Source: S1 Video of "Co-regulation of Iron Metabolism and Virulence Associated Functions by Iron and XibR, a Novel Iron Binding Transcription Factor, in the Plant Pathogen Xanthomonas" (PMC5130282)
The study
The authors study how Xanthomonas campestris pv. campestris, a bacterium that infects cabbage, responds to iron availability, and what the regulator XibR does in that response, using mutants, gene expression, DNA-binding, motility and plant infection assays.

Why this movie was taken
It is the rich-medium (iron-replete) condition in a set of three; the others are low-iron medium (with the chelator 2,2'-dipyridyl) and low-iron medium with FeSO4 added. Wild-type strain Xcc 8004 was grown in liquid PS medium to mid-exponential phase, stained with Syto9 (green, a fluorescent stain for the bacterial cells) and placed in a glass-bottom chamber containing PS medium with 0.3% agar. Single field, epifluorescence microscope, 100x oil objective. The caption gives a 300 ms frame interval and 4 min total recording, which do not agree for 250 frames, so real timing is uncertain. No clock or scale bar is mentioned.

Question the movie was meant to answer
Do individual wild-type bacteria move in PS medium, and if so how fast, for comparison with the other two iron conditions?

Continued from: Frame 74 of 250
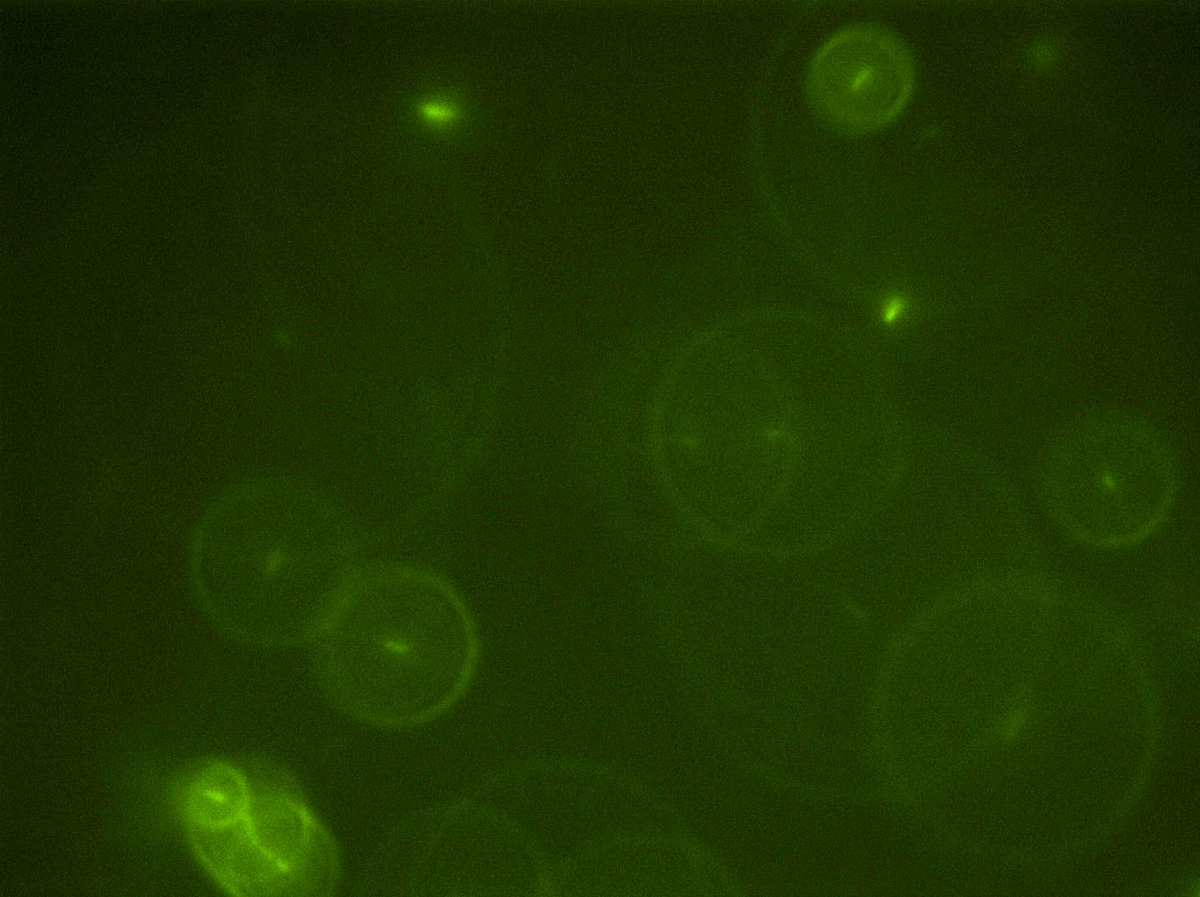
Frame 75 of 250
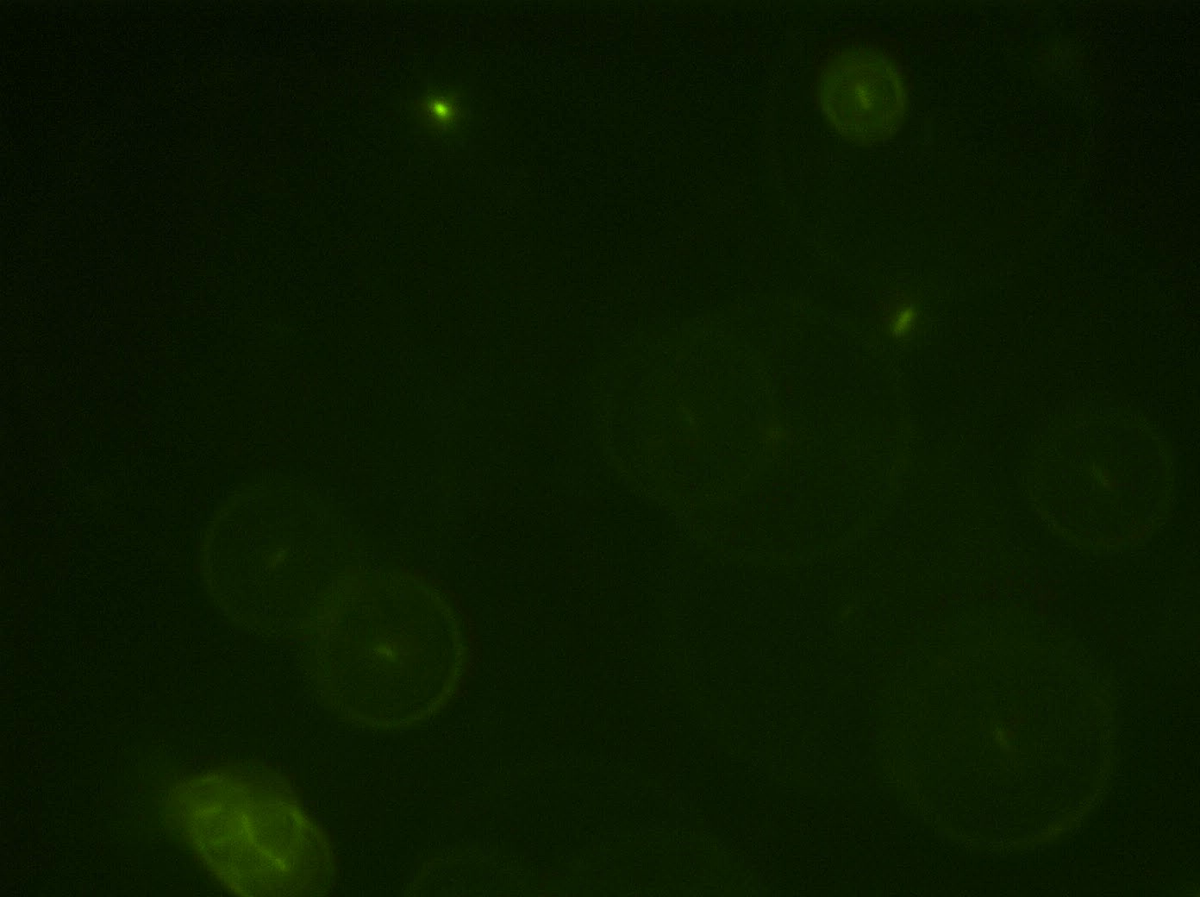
The cells remain at the mercy of thermal motion: over this single interval (about 0.3 or 1 s), every rod I can match stays within about a body length. The right-centre rod edges rightward again, but also downward, so it slips across its long axis rather than along it. A driving polar flagellum should not produce that, which supports diffusion, perhaps with a slight local current. The upper-left rod tips from side-on to nearly end-on while hardly moving, so it is free to rotate but is not advancing.

Depth changes are again independent. The upper-right and lower-right cells approach focus as their halos shrink, while the right-edge cell and the left one of the central pair recede. A focus shift alone would not easily explain this mixture.

The V-shaped body holds its angle, and the rod beside its upper end blurs but probably stays close, leaving tethering possible. The field-wide dimming does not show Syto9 loss.

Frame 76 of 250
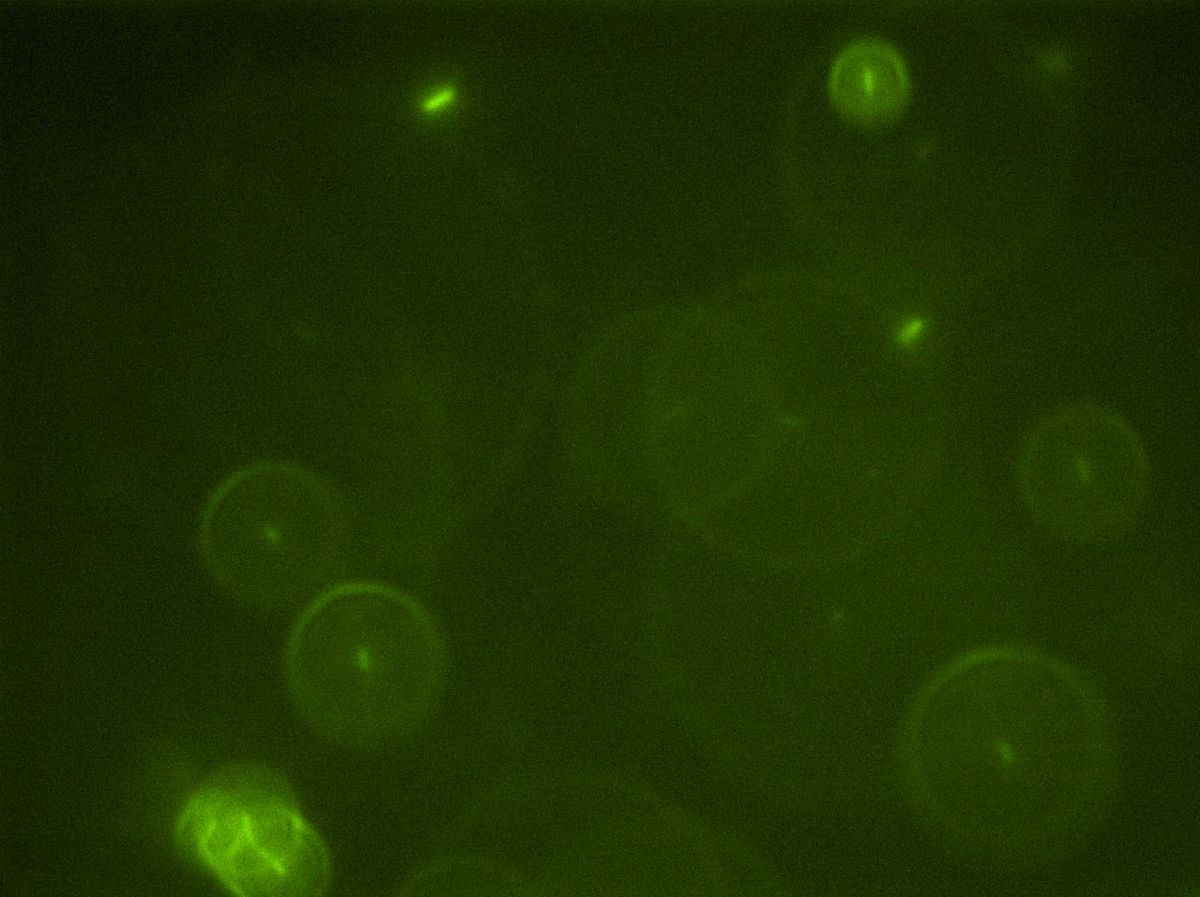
The cells are still diffusing, and none is propelled: in this single interval (about 0.3 or 1 s), each one I can match moves less than about a body length. The rod right of centre takes another small step right and down, across its long axis. This sideways slip persists, so a weak local current is plausible alongside diffusion, but a polar flagellum driving it forward is not. The lower of the two left-hand cells steps left as it swings from crosswise to upright, while the upper-left rod tips back to side-on almost in place, showing that both still rotate freely.

The right-edge cell now approaches focus, reversing its earlier recession. The upper-right, left-hand and lower-right cells also approach, whereas the central pair seems to recede. Their reversals suggest independent wandering in depth, though a small focus shift could contribute.

The V-shaped body holds its place and angle. Its nearby rod is not clearly resolved, so tethering remains untested.

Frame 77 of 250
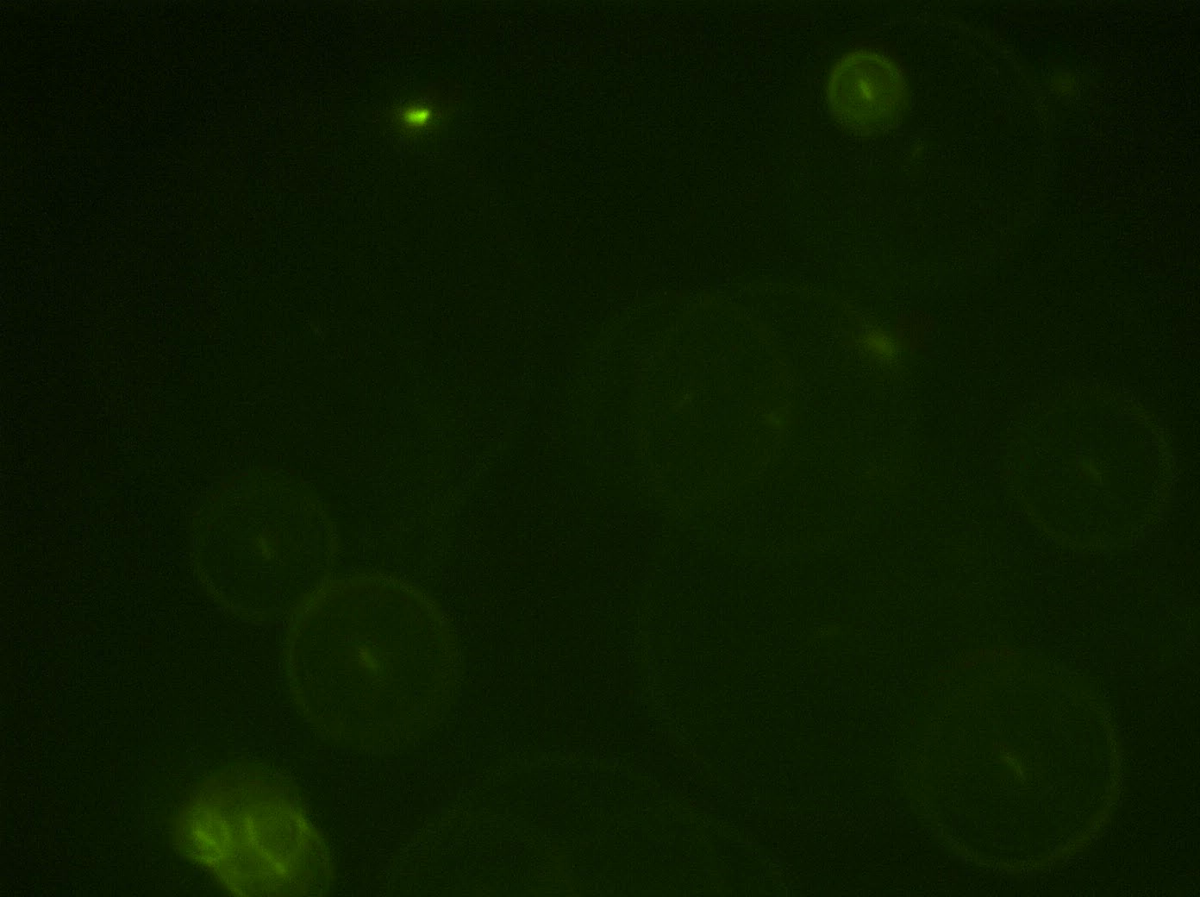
Brownian motion still governs these cells: in this single interval (about 0.3 or 1 s), each one I can match moves about a body length or less. The right-centre rod steps back leftward and down as it blurs, undoing much of its recent rightward progress, so the steady local current I suggested for it now looks unlikely. This step and the upper-left rod's move down and left both lie roughly along the cells' previous long axes. That is the direction a polar flagellum would push, but a rod also diffuses most easily lengthwise, and one short step is not a run.

Depth changes remain mixed. The right-edge cell and the lower of the left-hand pair recede as their halos widen, while the upper-right cell approaches slightly, so a shared focus shift cannot explain them all. The lower left-hand rod also swings from upright to diagonal almost in place, still free to turn. The V-shaped body stays put; the field-wide dimming is not Syto9 loss.

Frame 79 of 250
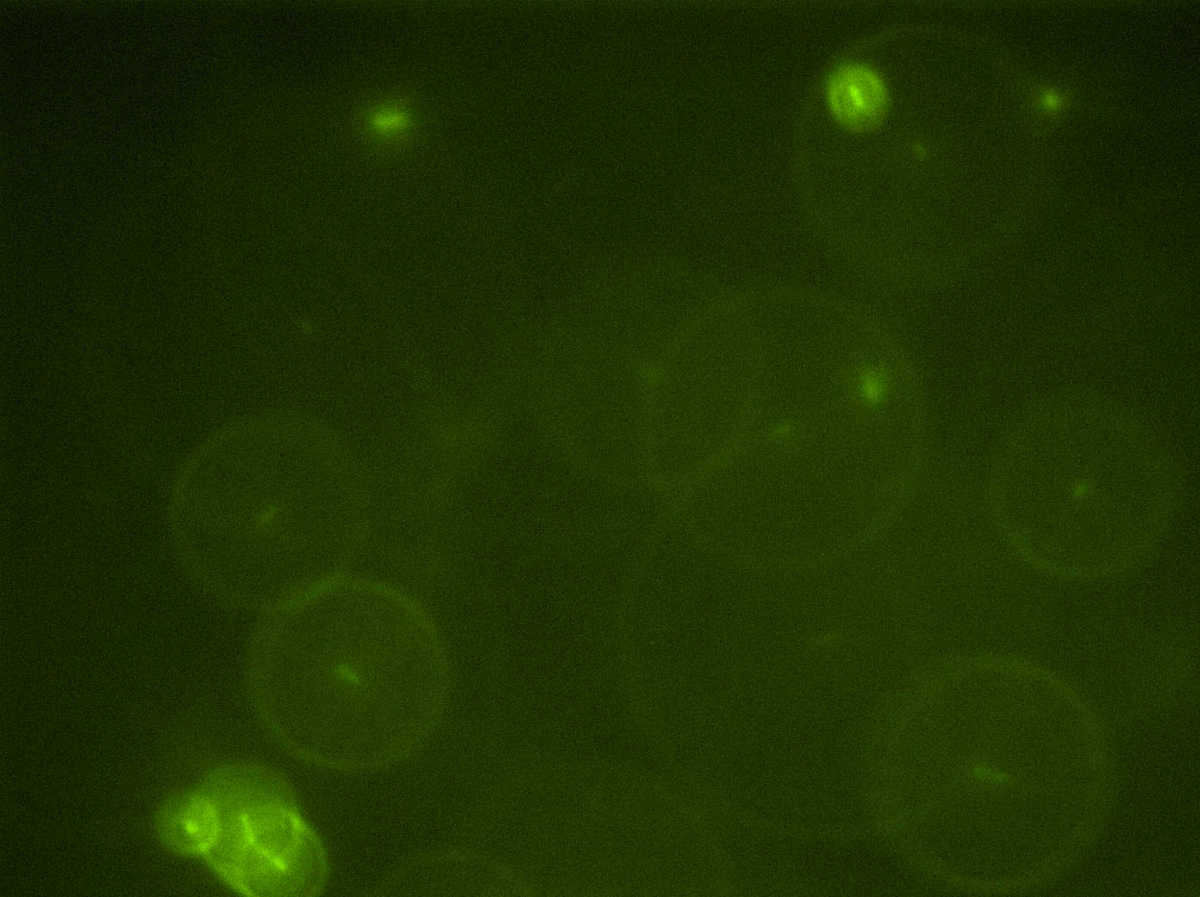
Brownian motion still governs these cells: over two intervals (about 0.6 or 2 s), each one I can match shifts by little more than about a body length. The right-centre rod keeps sinking down the field while it turns from diagonal to crosswise and then towards upright. Its path does not follow its axis, so a polar flagellum is probably not driving it. The upper-left rod continues left as it blurs, but it shortens towards end-on midway, so this too looks more like drift and tumbling than a run.

Several cells now recede together: halos widen around both left-hand cells and the right-edge and lower-right cells. A slight focus change or flow in depth may contribute, but the upper-right cell approaches focus, so independent wandering remains.

The V-shaped body holds its place and angle. The rod beside its upper end is resolved again and tips nearly end-on without leaving, modestly supporting a tether or confinement. The final field-wide brightening is not Syto9 uptake.

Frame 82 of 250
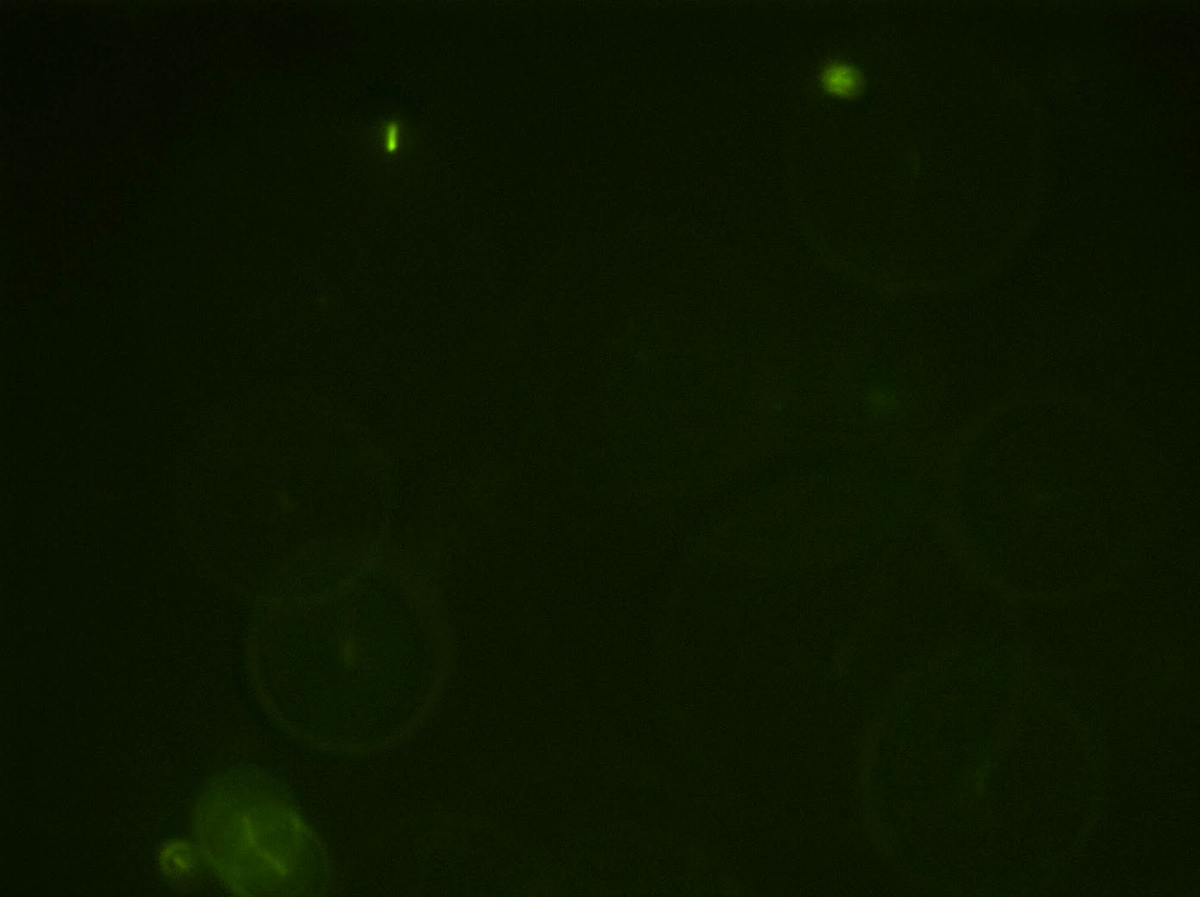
Thermal motion still accounts for these cells: over three intervals (about 1 or 3 s), each one I can follow ends only about a body length from its start. The upper-left rod comes into sharp focus while swinging from crosswise to upright, and the lower-right rod passes through an end-on view before turning upright almost in place. Such large turns with so little travel suggest free rotation without effective flagellar thrust. The right-edge cell slips left roughly along its axis, but too slowly and briefly to count as a swim.

The V-shaped body stays put while the rod beside it turns side-on, then slides down and away until a gap opens between them. This weakens the short tether I suggested; a longer, flexible link or simple proximity now fits better. The upper-right cell approaches focus even as the whole field dims, so the dimming does not indicate Syto9 loss.

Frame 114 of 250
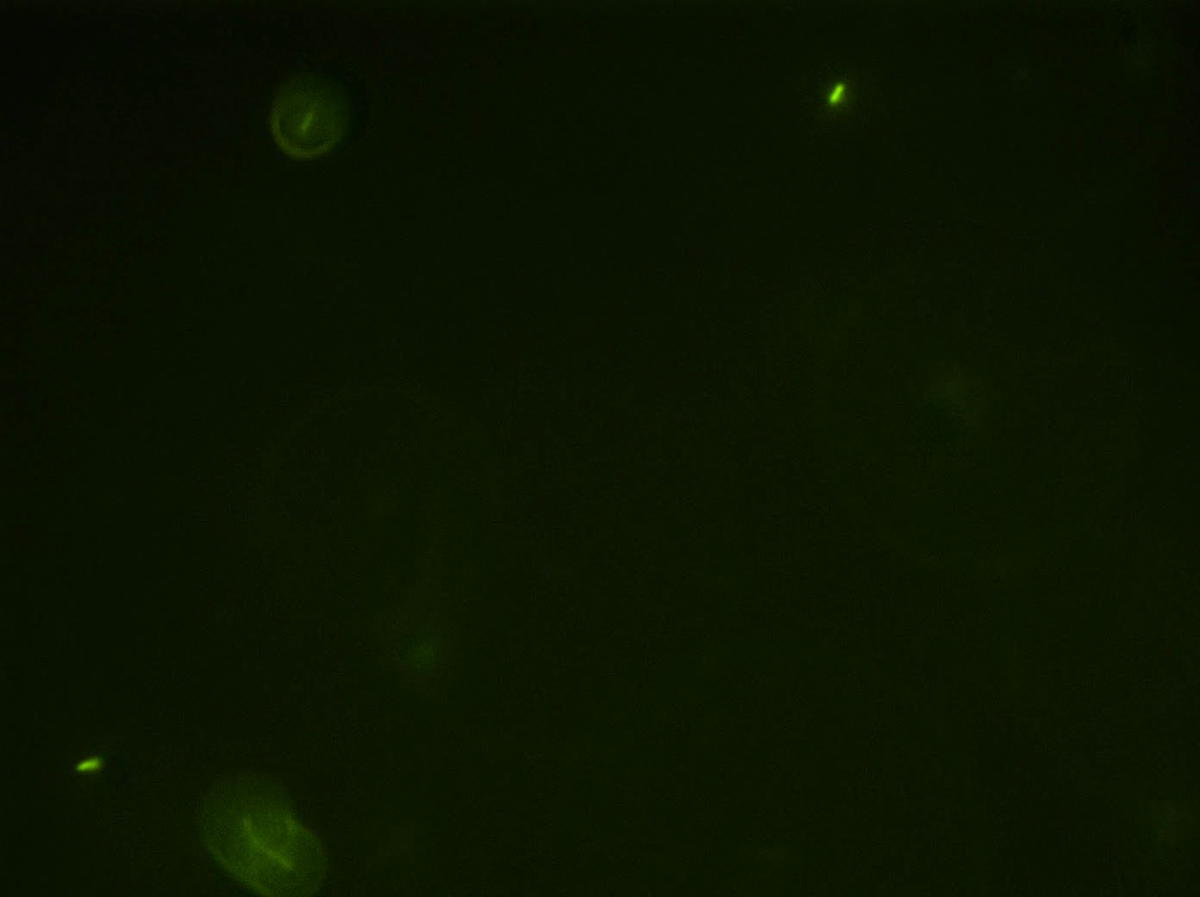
Diffusion still explains the cells' movement, but one of my earlier ideas fails: the rod beside the V-shaped body has wandered about four body lengths away over these 32 frames (about 10 or 31 s), so it was probably only a neighbour, not tethered. Its retreat is stepwise, left and then up, with changing orientation and a pause late on, unlike a flagellar run. For a micron-scale rod in water, thermal motion alone could carry it that far.

The upper-left rod climbs, doubles back slightly, then moves left and recedes, while the upper-right rod loops back almost to its start. The right-centre rod comes in and out of focus, then drifts about four body lengths rightward while its axis keeps turning, and finally fades. These differing paths argue against flow.

The V-shaped body keeps its place and angle, probably stuck to glass or caught in agar. Its halo keeps tightening, though, to about half its early width, so either it is settling toward the focal plane or focus is creeping toward it. Slow changes in other cells' sharpness therefore cannot all be read as real movement through depth, although their reversals and opposite changes can.

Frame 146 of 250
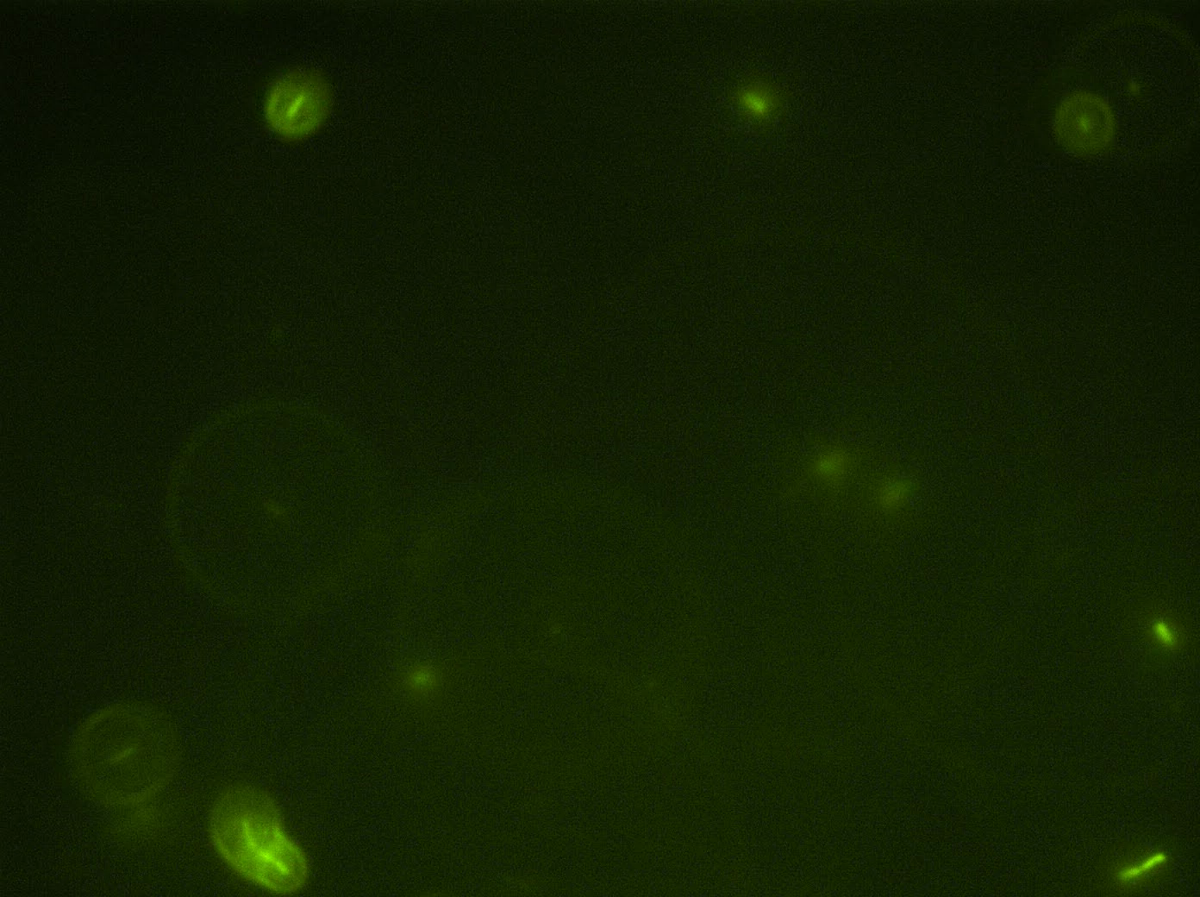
Thermal motion still explains most of this population: over these 32 frames (about 10 or 31 s), no cell makes a clear sustained run. The upper-left rod wanders left by about two body lengths, then returns almost to its start, repeatedly turning and changing depth. The upper-right rod ends about three body lengths to the left, but its path turns up, down and then sideways while it blurs, unlike propulsion along a polar axis.

The two haloed cells in the upper-right corner exchange depths late in the interval: one halo shrinks step by step as its cell approaches focus, while the other widens as its cell recedes. Each moves only about one to two body lengths sideways, so neither has swum. Opposite changes side by side also rule out a focus shift as their cause.

At lower right, a blurred cell sharpens into a slightly kinked rod about twice the usual length, probably dividing or a pair of joined daughters. Such a cell would fit continued growth without visible swimming, though no division is seen. The V-shaped body remains in place while its halo tightens further.

